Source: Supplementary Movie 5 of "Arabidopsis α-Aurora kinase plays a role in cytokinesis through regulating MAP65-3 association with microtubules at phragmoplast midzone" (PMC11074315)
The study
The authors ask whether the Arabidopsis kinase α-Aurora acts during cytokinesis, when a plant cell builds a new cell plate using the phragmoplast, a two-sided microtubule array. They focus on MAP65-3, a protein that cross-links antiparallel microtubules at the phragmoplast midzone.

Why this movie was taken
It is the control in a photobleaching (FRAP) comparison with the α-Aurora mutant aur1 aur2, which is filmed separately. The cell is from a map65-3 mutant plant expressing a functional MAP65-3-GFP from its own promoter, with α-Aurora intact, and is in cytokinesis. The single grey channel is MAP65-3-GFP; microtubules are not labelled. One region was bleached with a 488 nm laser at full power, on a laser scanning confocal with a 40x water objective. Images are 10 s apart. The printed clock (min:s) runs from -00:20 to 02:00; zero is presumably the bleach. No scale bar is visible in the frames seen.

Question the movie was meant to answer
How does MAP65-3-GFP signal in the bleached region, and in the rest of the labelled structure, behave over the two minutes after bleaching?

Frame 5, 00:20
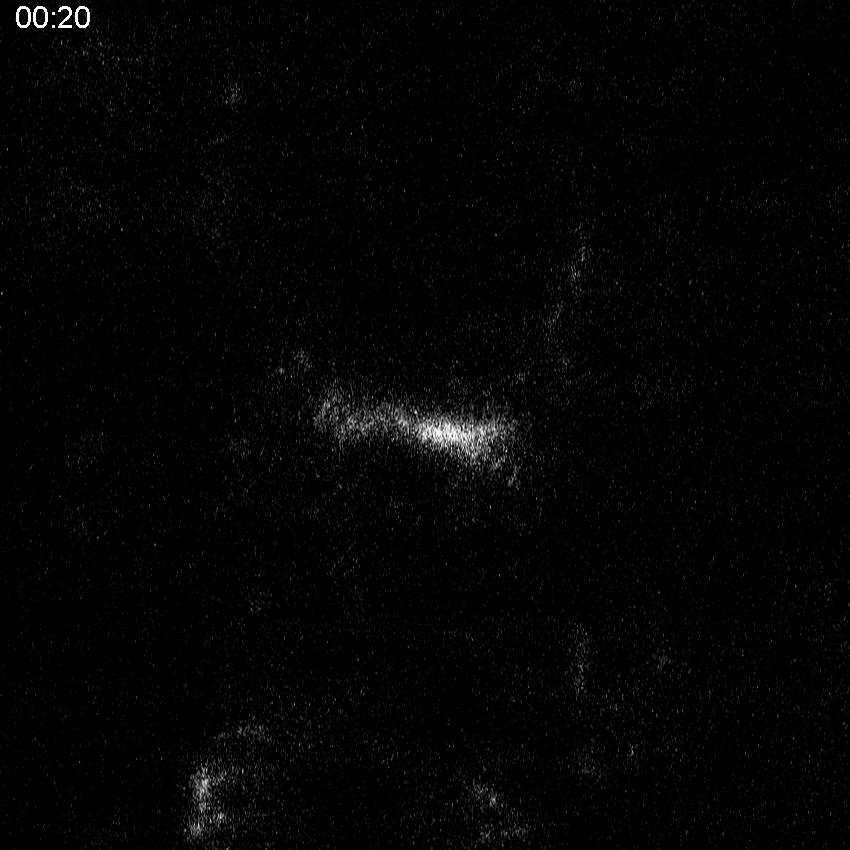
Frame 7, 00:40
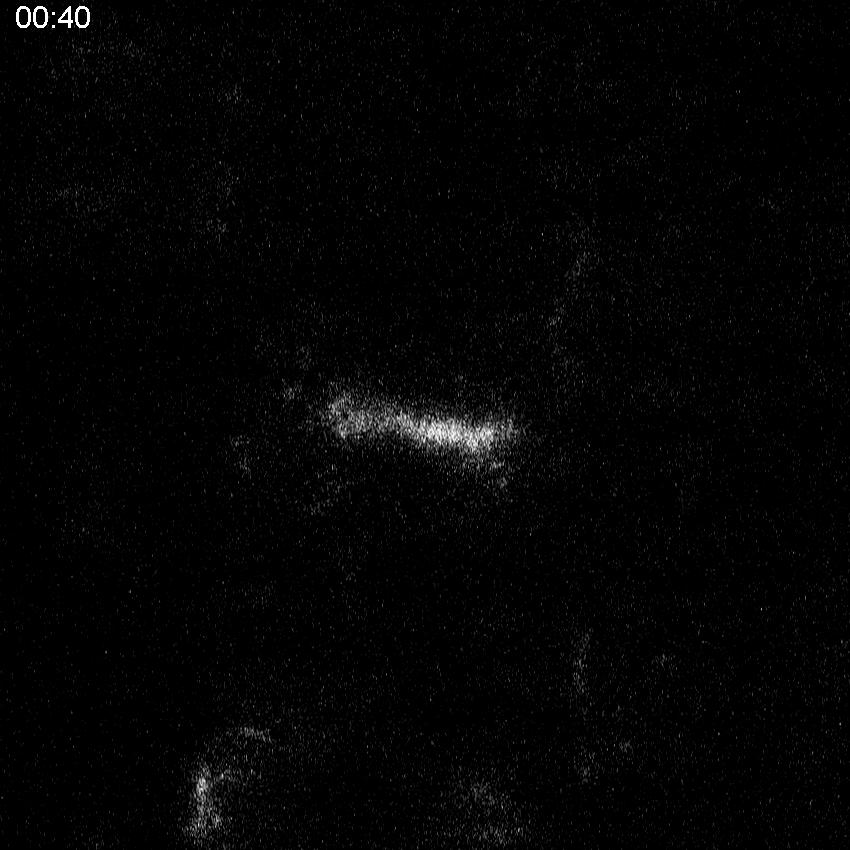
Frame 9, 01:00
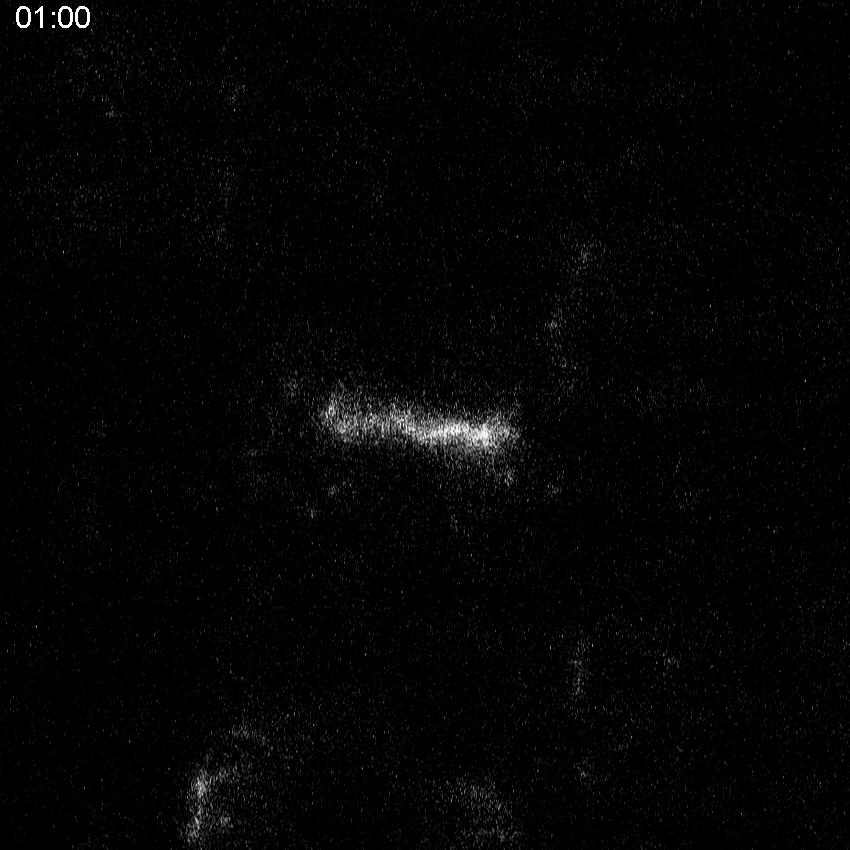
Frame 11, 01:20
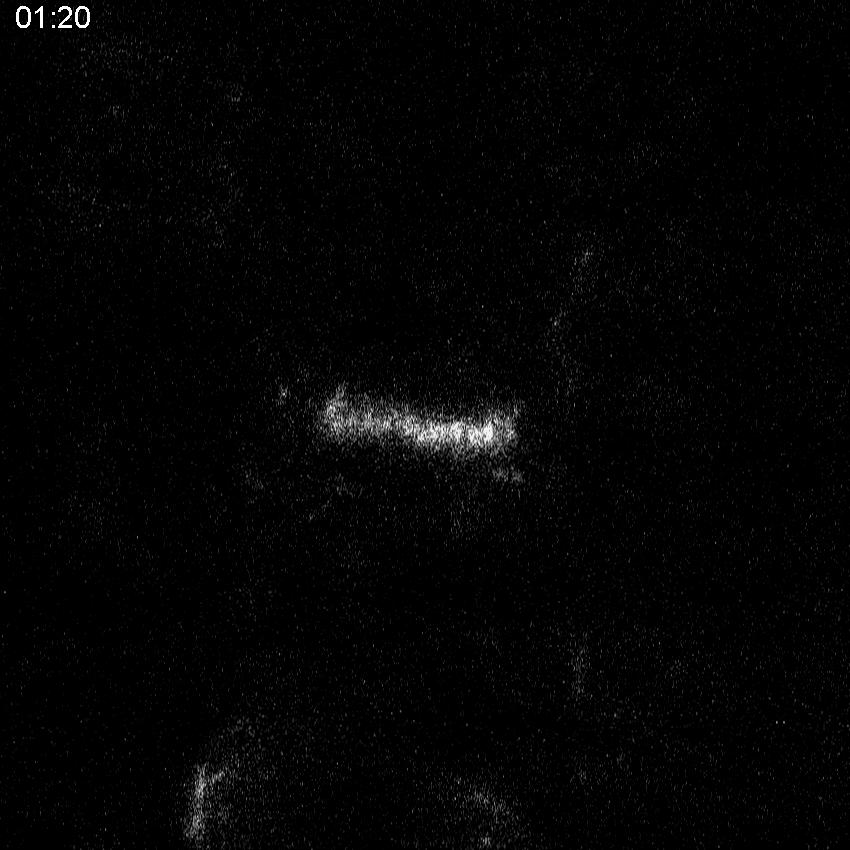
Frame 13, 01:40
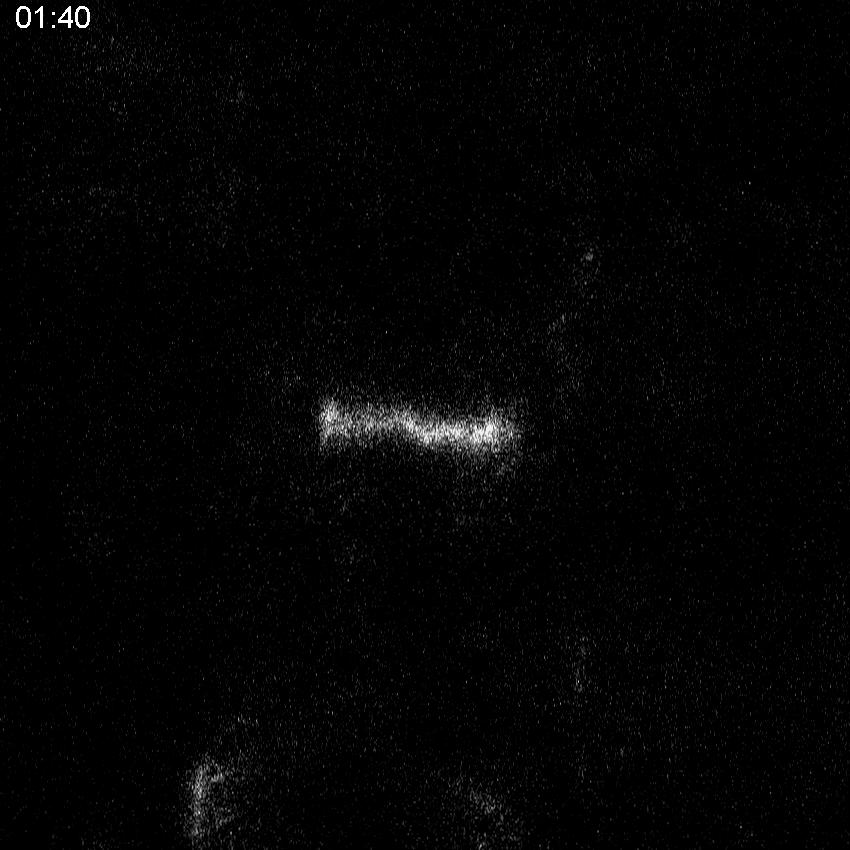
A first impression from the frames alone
The strongest MAP65-3 gain is at a margin that was faint before the bleach, so it is not refilling of bleached sites. Seen: the margin beyond the prebleach bright edge rises through the movie to nearly four times its prebleach level, while the neighbouring bleached stretch stays near 45% from about 01:00. Known: phragmoplast microtubules polymerise at the periphery during expansion. Inference: MAP65-3 loads onto new or previously cross-linker-poor overlaps at the rim, separately from turnover in older overlaps. A FRAP region that includes this margin would mix growth with exchange and overstate the mobile fraction. The same bias would affect a control-mutant comparison if the two phragmoplasts expand at different rates. Slow tilt or focus drift remains possible.

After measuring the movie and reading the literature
MAP65-3's bright edge re-forms farther out after bleaching
In one filmed plant cell, after half of the division apparatus was bleached, the cross-linker MAP65-3 formed a new bright edge about 1 micrometre beyond the old one while the old stretch refilled only by half, probably because the apparatus was growing outward, although a focus shift at the bleach may have added to it.

What could not be tested comes first. No z-stack and no tubulin label exist for this cell, so neither a local tilt nor new microtubules can be shown. The same margin test on the bleached side of the other FRAP movies came out negative in 3 of 3; those are a kinase mutant and two MAP65-3 variants, so no second unmodified control was available.

The observation itself holds, in one cell. The strip just outside the old bright left edge rises from about 17 to 68 grey levels, 3.98 times its prebleach level (blank SD 0.83). Other box choices give 3.3-3.4. The bleached interior stays at about 0.47-0.51 from 60 s, while the strip goes on climbing. The bright rim at x 349 is rebuilt near x 318.

The likeliest cause is expansion, the ordinary outward growth of the phragmoplast. Both ends advance, and at the unbleached end signal moves from the inner zone (0.75) to the outer (1.58) at a nearly constant total. In Supplementary Movie 9, with no bleach, MAP65-3 and tubulin lengthen together, and on one of two sides a matching strip gains 1.8-2.6-fold in 140 s once the cell is nearly still.

Two measurements weaken this. The 3.3-4-fold gain is larger than in any drift-free unbleached strip, including this cell's own far end (1.35). And most of the edge displacement coincides with the bleach, when reference structures also step in brightness and position. A focus change probably contributes early. It does not explain the steady rise from frame 5 to 15, when references are flat or falling.

For the FRAP measurement, the box drawn in Fig. 4a includes the margin, and the Methods average the bleached region. The margin supplies 31-42% of the gain in that box. Leaving it out lowers the plateau from 0.82 [0.74-0.98] to 0.52 [0.49-0.57]. The half-time falls from 51 to 31 s, but the intervals overlap, so that effect is only suggested. The paper compares half-times, and wild-type MAP65-3 on tobacco-leaf microtubules, where nothing expands, has a similar one, 71.1 s. Nothing here threatens its conclusion: the mutant's bleached core is still only about 0.18 recovered at two minutes.

The source paper reports edge-ward movement of MAP65-3, and its authors discuss a related late-stage ambiguity with reviewers. It does not separate margin gain from exchange. Mixing movement with turnover is known from actin. What remains new is small: one cell, one side, one box.

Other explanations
1. Focus, tilt or stage step at the bleach, bringing a wider section of the disk into view: about 28% as main cause, likely as a contributor to the first 30-40 s. For: references step at frame 3, the edge jump coincides, the right tip changes shape, the margin is not dimmed by the bleach, and S13 also changes abruptly at its bleach (new puncta; correlation 0.99 to 0.95). Against: references are flat or falling while the margin rises steadily over frames 5-15. Local tilt cannot be excluded.
2. MAP65-3 filling pre-existing, cross-linker-poor overlaps without growth: about 7%. For: a faint band was already there. Against: both ends advance. Not separable without tubulin.
3. Outward sliding of existing overlaps: about 4%. Against: the neighbouring overlaps were bleached to about 20% and would bring dark protein.
4. Noise, saturation or scaling: below 1%. Margin gain is about 60 times blank SD; saturated pixels at most 0.22% of the midzone crop.

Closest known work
Nearest: PMC11074315 (source; opened). Same protein and cell; states that new microtubules assemble at the expanding edge and that MAP65-3 moves to leading edges. Left as new: in one cell, margin gain separated from interior recovery inside the bleached box.
- PMC10355833 (opened): a leading zone, and a MAP65-3-GFP domain of constant size (about 2 um) during expansion. No MAP65-3 FRAP in the passages read.
- PMC9639824 (opened): long FRAP recordings of actin stress fibres mix movement with turnover. Same kind of confound; bulk flow, not edge growth.
- PMC13323771 (opened): MAP65-3 needed for interdigitation at the leading edge. No rim FRAP in the passages read.
- PMC6421500 (opened): review; nothing on zone-resolved MAP65-3 FRAP in the passages read.

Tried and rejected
- First profile band missed part of the tilted midzone; redone.
- Half-maximum edges in frames 3-4 are not meaningful, the whole left side being bleached.
- Absolute-threshold edges (600-1000) stay near x 304-321, following the faint outer band; only the bright rim moves.
- Fits normalised to the unbleached interior (75 s against 43 s) dropped: that reference loses signal by redistribution. The match to the published 75.5 s depends on it and is not evidence.
- Claim that growth lengthens the half-time withdrawn to "suggested": bootstrap intervals overlap.
- S9 windows with 3.9-8.2x rejected because of drift; tubulin ratios on the S9 left side are unusable late (near-zero or negative denominators).
- Margin-only exponential fits did not saturate.
- Phase-correlation drift on the dim main-movie wall is noisy.

